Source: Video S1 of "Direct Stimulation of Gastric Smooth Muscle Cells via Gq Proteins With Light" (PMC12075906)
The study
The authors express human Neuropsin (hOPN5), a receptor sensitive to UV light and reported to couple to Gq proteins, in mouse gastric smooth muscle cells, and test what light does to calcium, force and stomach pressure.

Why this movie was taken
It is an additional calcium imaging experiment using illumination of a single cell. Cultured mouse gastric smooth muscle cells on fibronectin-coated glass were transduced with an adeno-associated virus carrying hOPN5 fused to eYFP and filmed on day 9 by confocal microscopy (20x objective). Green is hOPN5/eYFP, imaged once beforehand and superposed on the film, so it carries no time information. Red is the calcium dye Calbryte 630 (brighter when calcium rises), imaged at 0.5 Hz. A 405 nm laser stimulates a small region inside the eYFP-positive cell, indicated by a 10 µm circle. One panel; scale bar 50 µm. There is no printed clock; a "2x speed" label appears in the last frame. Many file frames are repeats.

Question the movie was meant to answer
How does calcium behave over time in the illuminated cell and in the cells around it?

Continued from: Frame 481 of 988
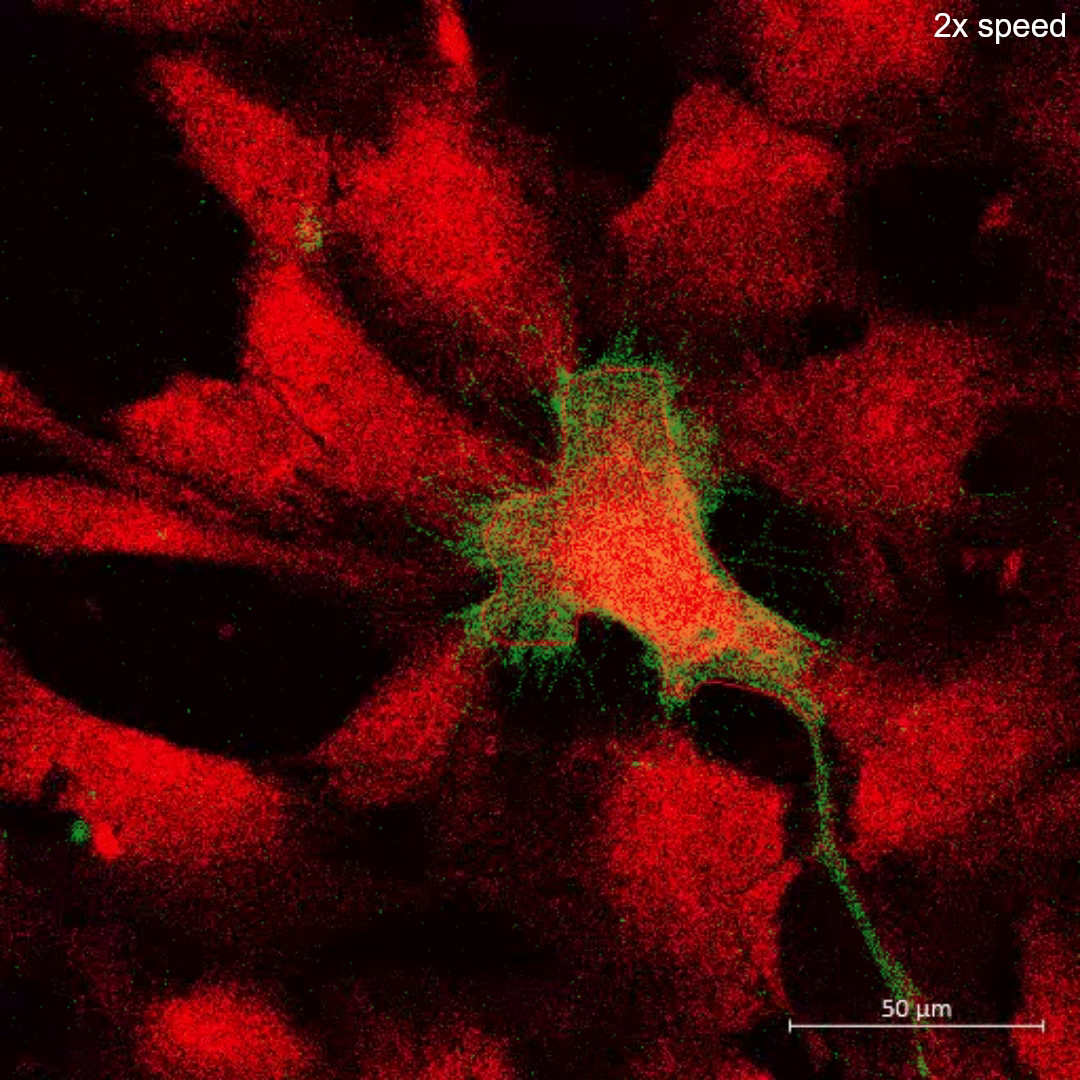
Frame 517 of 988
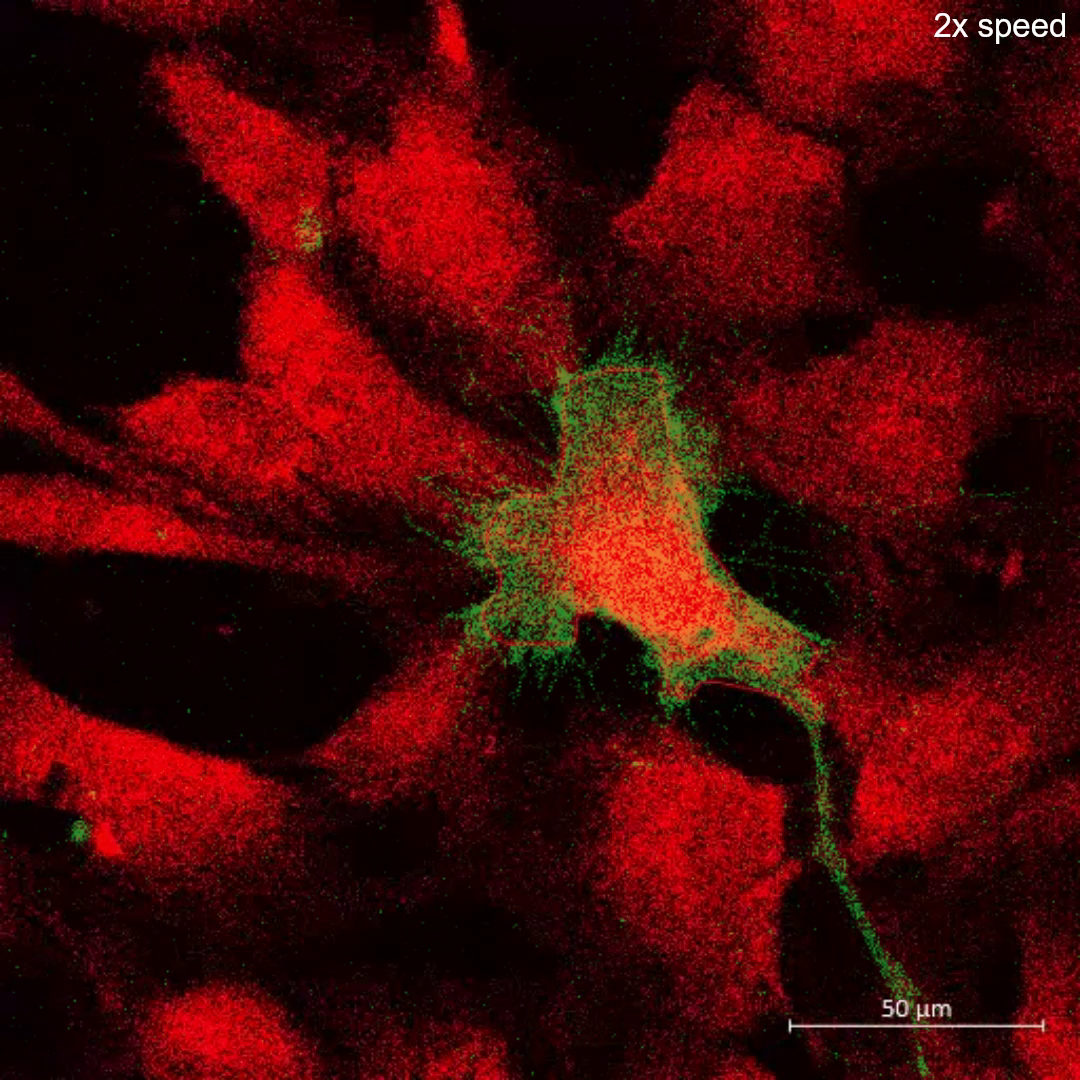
The hOPN5 cell continues to clear calcium at a similar unhurried pace, and the high-calcium region is withdrawing from the upper body, the part that received the 405 nm spot. Over about 10 s, if distinct images are 2 s apart, Calbryte 630 fades gradually in the lower top lobe, the upper shoulder and the body's left side, with further dimming of the left flat edges. The tail base is almost back at rest. The lower centre stays brightest, and the arm toward the tail, also near the ceiling, changes little. Since the lit site empties ahead of the centre, release is probably no longer driven mainly from there. IP3 is probably falling throughout the cell, with pumps and exchangers slowly winning over residual release or entry. Local bleaching at the spot could still exaggerate the loss.

No neighbour rises in a sustained way, so the response remains confined to the lit cell. The cleft between the two neighbours to the left blurs and largely disappears without the cells moving apart, which points to focus and not to retraction.

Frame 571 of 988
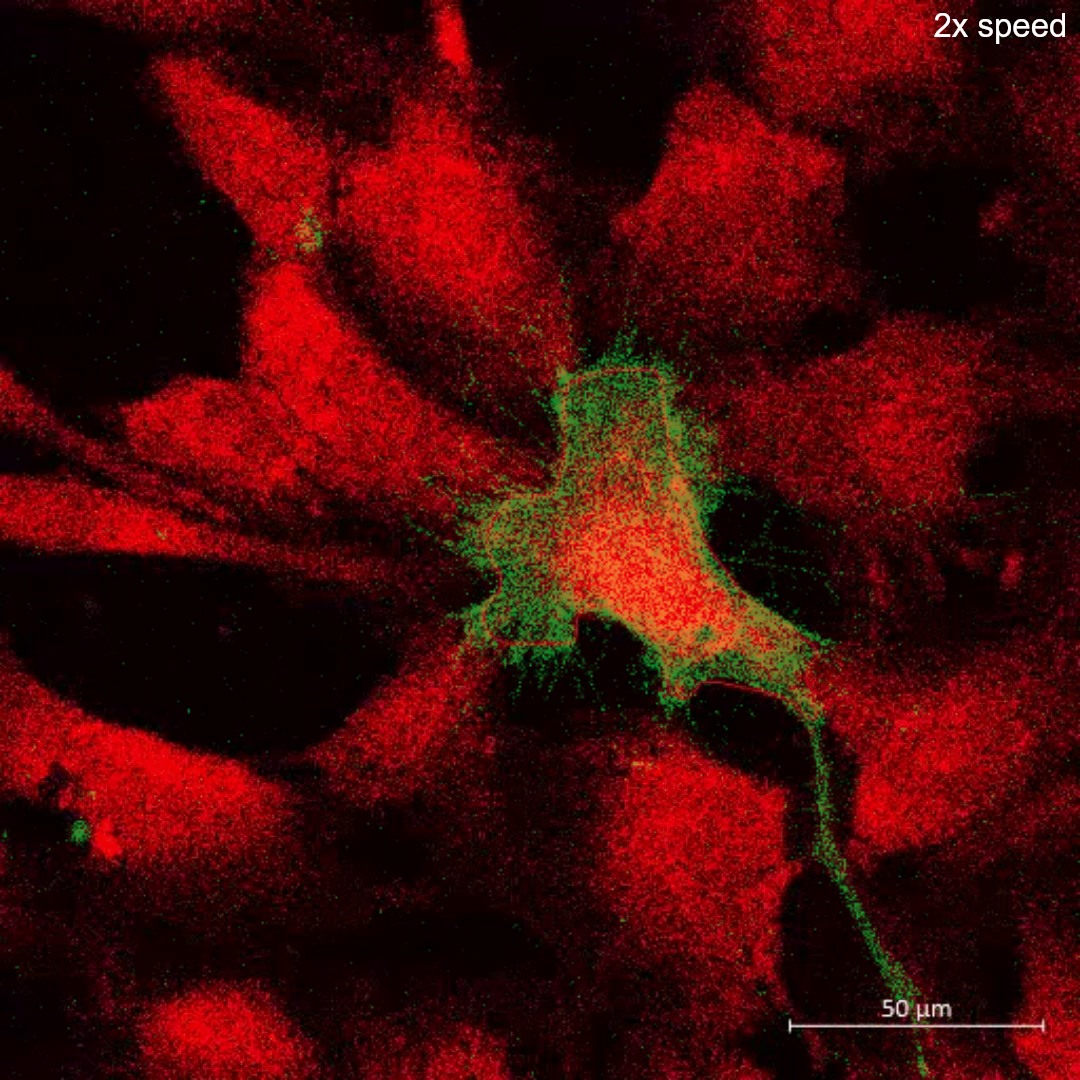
The hOPN5 cell's margins are nearly back at rest, so the remaining calcium signal is drawing into its core. Over roughly 14 s, if distinct images are 2 s apart, Calbryte 630 falls to within about 10–15% of its resting level in the top lobe and lower left flat edge, and the tail base reaches it. The upper left edge and lit upper body are still about 20% up. The thick centre remains the brightest part but is now coming off the display ceiling, and the fully bright area shrinks by about a third. No new circle, renewed rise or oscillation appears.

The decline flattens in the margins because little excess calcium is left there for pumps and exchangers to remove. In the centre, residual IP3-driven release or store-operated entry may still feed the cytosol. Greater thickness also makes the centre brighter, as it was before the flash, so not all of its signal is extra calcium.

Neighbours still show no sustained rise or wave. A cell to the left shows crisper texture, and the cleft beside it returns. This repeated, reversible change points to focus and not to contraction or delayed coupling.

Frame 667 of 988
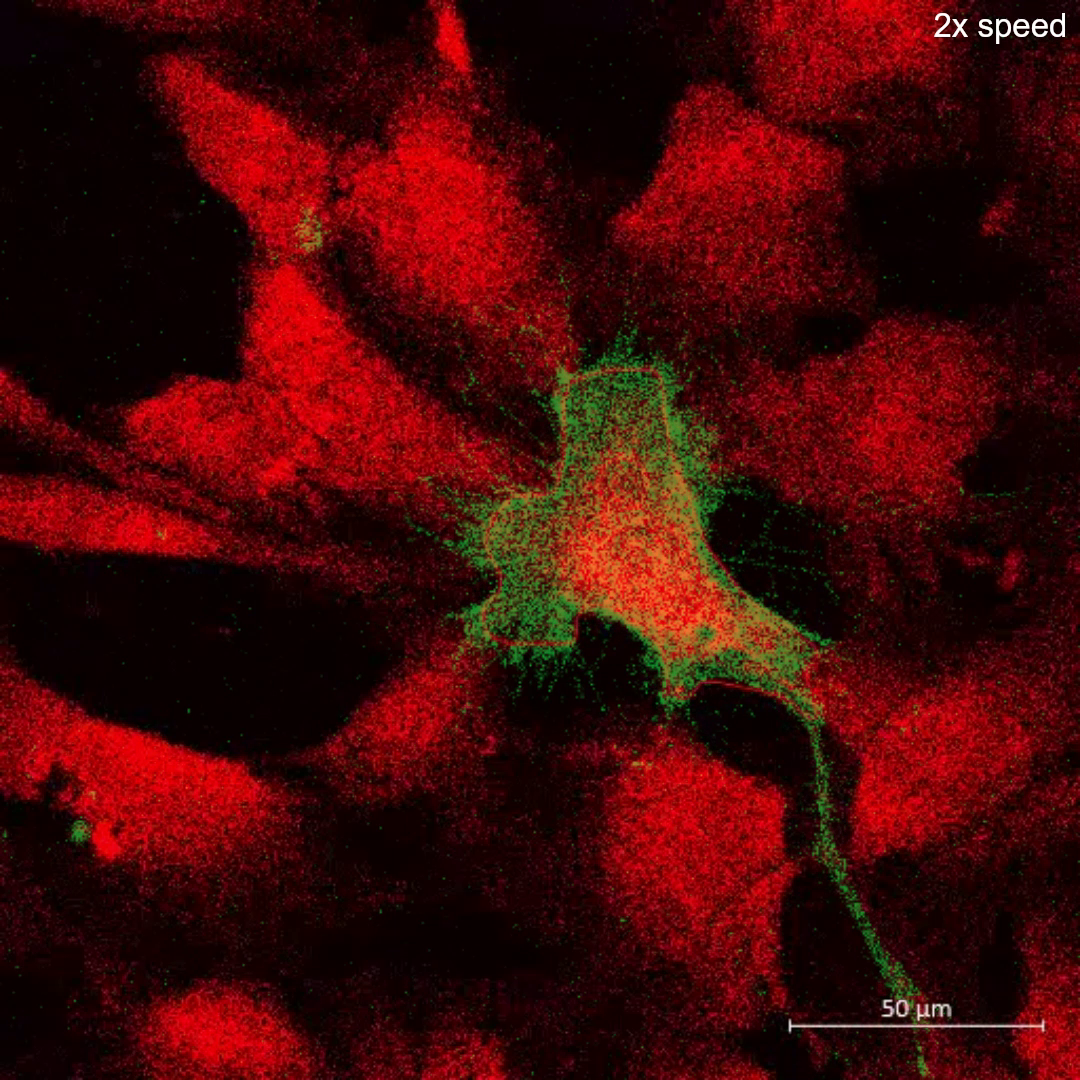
The hOPN5 cell's recovery has now reached its core: calcium in the thick body is falling visibly, where saturation had been hiding part of the decline. Over roughly 26 s, if distinct images are 2 s apart, Calbryte 630 loses its solid brightness through the centre and upper body, becoming more mottled. The arm toward the tail weakens with it. The top lobe and left flat edges were already dim and change little, so they are close to rest.

The fall is gradual, with no new circle, rebound or oscillation. IP3-driven release and any store-operated entry are therefore probably fading, letting pumps and exchangers empty the part with the most cytosol per membrane. Bleaching could contribute, but most neighbours stay within about 2%, so it is unlikely to be the main cause.

The cells that touch the hOPN5 cell still show no rise. The upper-left neighbour, one cell farther away, has begun to brighten slowly, by about 5% over its whole body. A signal relayed from the lit cell should have raised the cells in between first, so this is more likely activity of its own than coupling. It is still small enough to need confirmation.

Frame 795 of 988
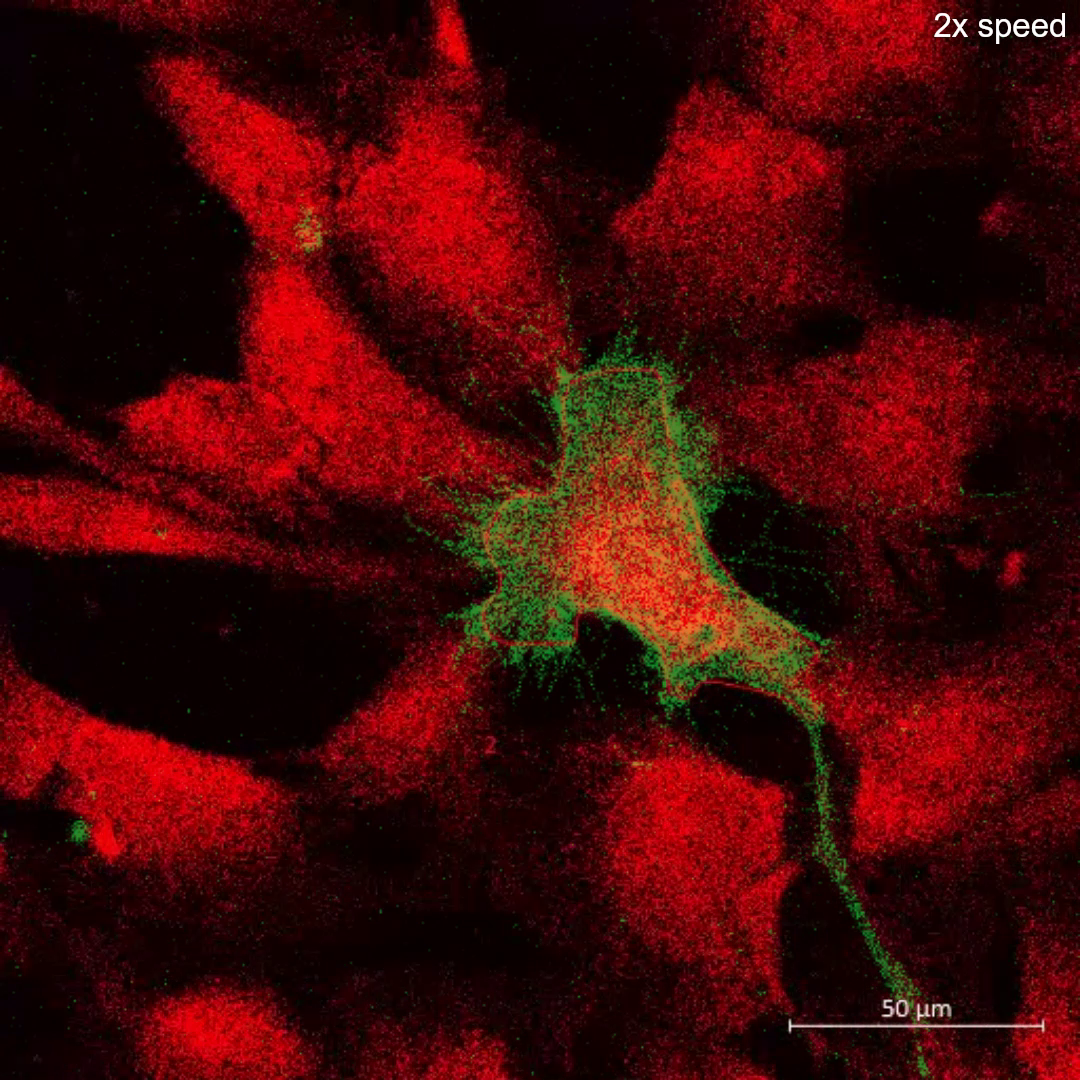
The hOPN5 cell is approaching its resting calcium, as clearance and supply come back into balance. Over roughly 34 s, if distinct images are 2 s apart, Calbryte 630 fades only slightly in the thick body, much less than during the preceding fall, while the lobe, tail base and tail stay at rest. The pattern again resembles the one before the flash, brightest in the thick centre, but the body and upper left edge settle roughly 5–15% above their earlier level. No new circle, rebound or oscillation appears. IP3-driven release has probably largely ended.

The touching neighbours still show no sustained rise or wave, so the response has passed without visible recruitment of the cells next to it. The upper-left neighbour, which does not touch the hOPN5 cell, behaves differently: its calcium signal keeps climbing slowly, to about 10% above its earlier level, over most of its body. The cells between the two stay flat and it does not shift position, so this is probably a slow spontaneous calcium rise and not a relayed one. Released ATP reaching only this cell seems unlikely, because nearer cells would meet it first. It could also still be a focus change limited to this cell.

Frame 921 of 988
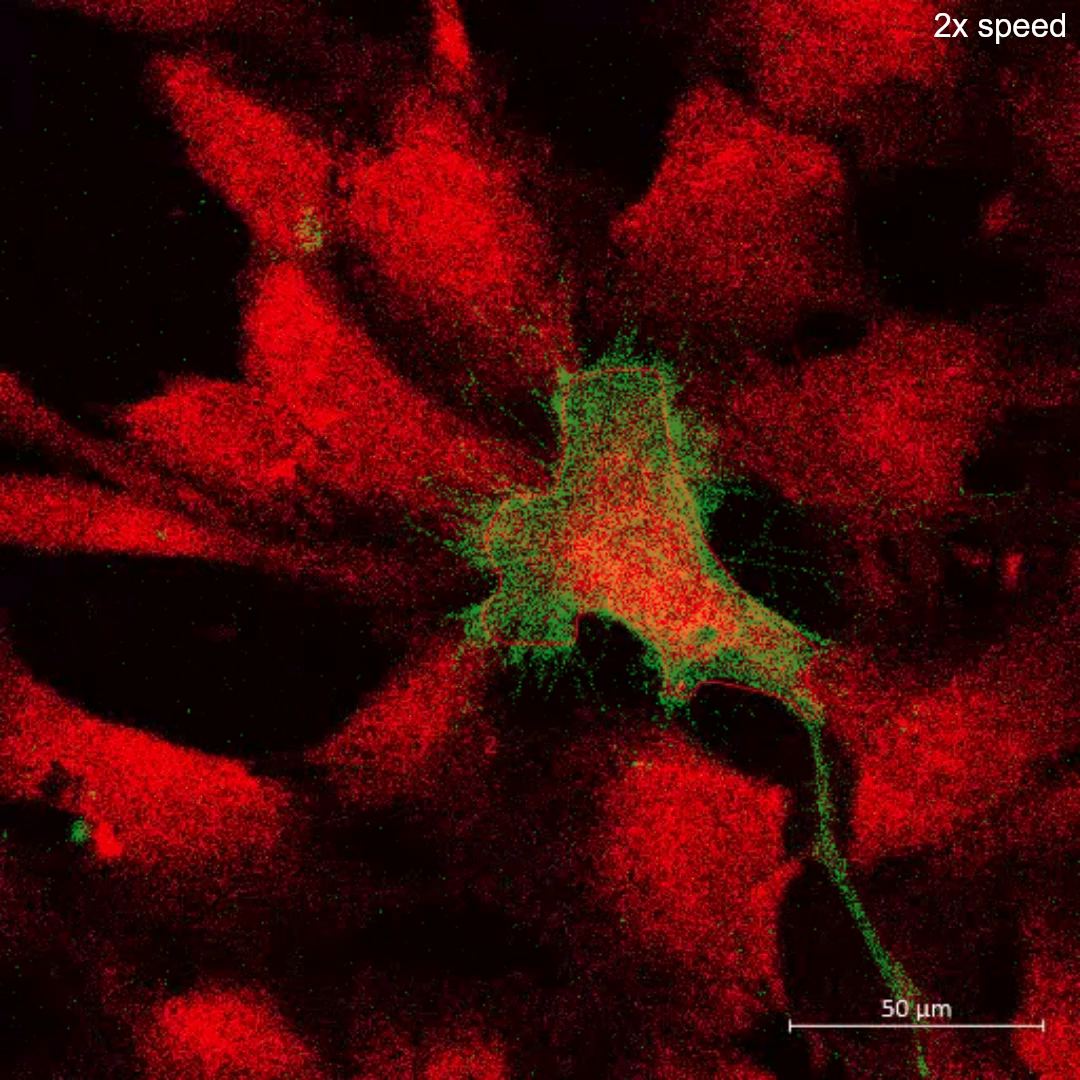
The hOPN5 cell has settled near rest, with calcium release and clearance roughly balanced again. Over about 34 s, if distinct images are 2 s apart, Calbryte 630 in the thick body changes little more than the flicker between images, and the lobe and tail base stay at rest. The body and upper left edge remain roughly 5–10% above their level before the flash while most neighbours have faded by 1–2%, so a small residual elevation is likely, or a slight change of shape or thickness. With no new circle and no rebound or oscillation, the flash has apparently produced one long transient. Whether the store has refilled cannot be judged without a second flash.

The neighbours touching the hOPN5 cell never show a sustained rise or wave, so its signal stayed private, although coupling below detection remains possible. The upper-left neighbour completes the top of its own slow calcium rise, peaking at about 12% above its earlier level, and then falls most of the way back. A reversible rise filling one cell, with the cells around it flat, looks like spontaneous activity. It shows that a small calcium change in a receptor-poor cell can be seen here, which strengthens the negative result in the touching cells.

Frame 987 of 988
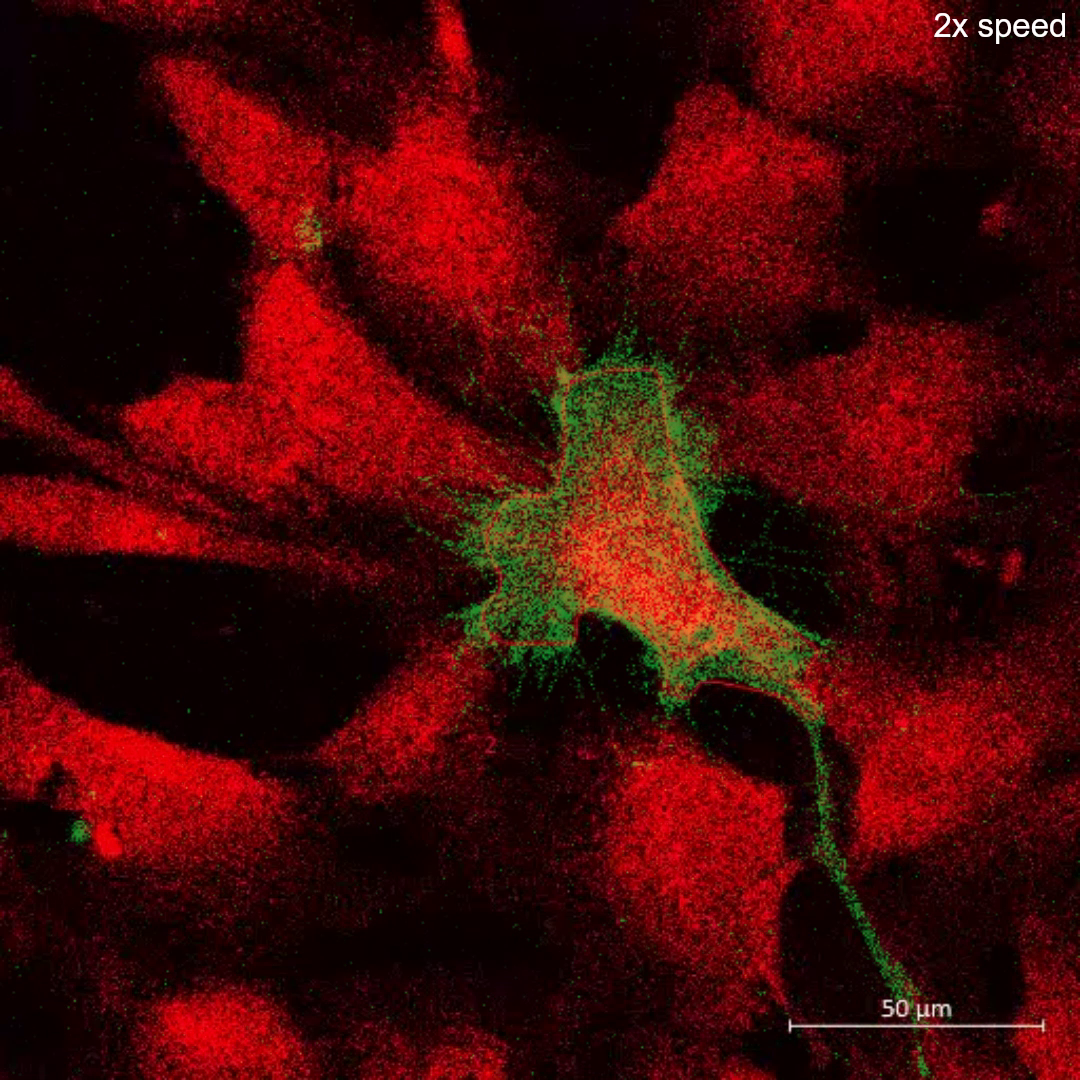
The hOPN5 cell stays near rest, with calcium release and clearance in balance. Over roughly 16 s, if distinct images are 2 s apart, Calbryte 630 in its thick body and the arm toward the tail varies only within image-to-image flicker, and the lobe and tail remain dim. The body still sits slightly above its level before the flash. No new circle, rebound or oscillation appears, so the recording ends after one long transient. This recovery makes lasting laser injury unlikely. However, no receptor-free cell was lit for comparison, so the movie alone cannot prove that hOPN5 caused the rise.

The touching neighbours still show no sustained rise or wave, and the upper-left neighbour is back at its earlier level after its own slow rise. IP3 and calcium therefore probably stayed largely within the lit cell, with any gap-junction or ATP signal too weak to trigger visible release next door. Coupling in intact muscle, where cells connect differently, could be stronger.

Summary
A gastric smooth muscle cell carrying hOPN5 answers one local 405 nm flash with a single, long, whole-cell calcium transient. Times assume the stated 2 s between distinct images, about 7.5 file frames each; the printed "2x speed" cannot confirm this, so absolute times and speeds are less certain than the order. Frames before 91 are one held image. The live baseline runs from frame 91 to 226, and the hOPN5 cell is quiet. The circle shows in frames 227–239 (two images). Calbryte 630 rises around the lit upper body by frame 241, fills much of the body by 249 and reaches the flat margins and tail base by 271, about 12 s after the circle appears. The unsaturated margins peak around frames 279–293 (about 14–18 s), are already falling by 331 and have lost half their rise by about frames 430–450 (just under 1 min). The first part of the long tail rises weakly and late. The thick centre leaves the display ceiling from about frame 517 and falls clearly by 667 (about 2 min). By frame 795 the cell is near rest, its body roughly 5–15% above the starting level.

This fits the known Gq pathway, in which phospholipase C makes IP3 and the sarcoplasmic reticulum releases calcium. Pumps and exchangers then probably clear it. The movie shows calcium, not those steps.

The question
In the illuminated cell, calcium rises locally, spreads through almost the whole cell, peaks within about 20 s and recovers over about two minutes (frames 241–795). The cells touching it show no sustained rise or wave, staying within about 2–3% even at its peak (frames 263–375). One neighbour that does not touch it, at the upper left, rises slowly by about 12% from about frame 630, peaks near 833 and returns by about 945. The cells in between stay flat, so this is probably spontaneous.

The movie therefore answers the question clearly for this cell, but only partly in general. It shows one cell and one flash, the bright body is at the display ceiling, and weaker or briefer neighbour responses could be missed. Without a lit receptor-free cell, it does not prove that hOPN5 caused the rise. In HEK cells, UV light raised calcium only when hOPN5 was present (PMC8975936).

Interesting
1. Calcium keeps spreading after the circle disappears, its front moving about 3–7 µm/s and not clearly slowing on the way to the tail (frames 241–271). IP3 diffusion with regenerative release could explain this. The spread is fairly certain, the mechanism is not. Faster line scans with an IP3 receptor blocker or a phospholipase C inhibitor would test it.

2. The elevation far outlasts the flash, without visible oscillation in unsaturated regions (frames 271–571). Lingering IP3 or store-operated entry could sustain it. A persistently active receptor is less favoured, because hOPN5's light effects stopped at once after UV in HEK cells (PMC8975936). Calcium-free medium or Orai blockers would test entry. A switch-off flash near 510 nm, effective in those cells, would test the receptor.

3. The upper-left neighbour's slow rise shows that unlit cells can change calcium on their own (frames 631–945). It was also dimming during the baseline, so it may be slowly active throughout. A change in shape or focus limited to this cell is less likely but possible. A longer recording without light would show how often this happens.

4. The cell does not visibly shorten while calcium is high (frames 271–375). Adhesion may hold the force, or cultured cells may have lost contractile proteins. Confidence is low, because the eYFP overlay is fixed. Traction force microscopy with live membrane imaging would help.

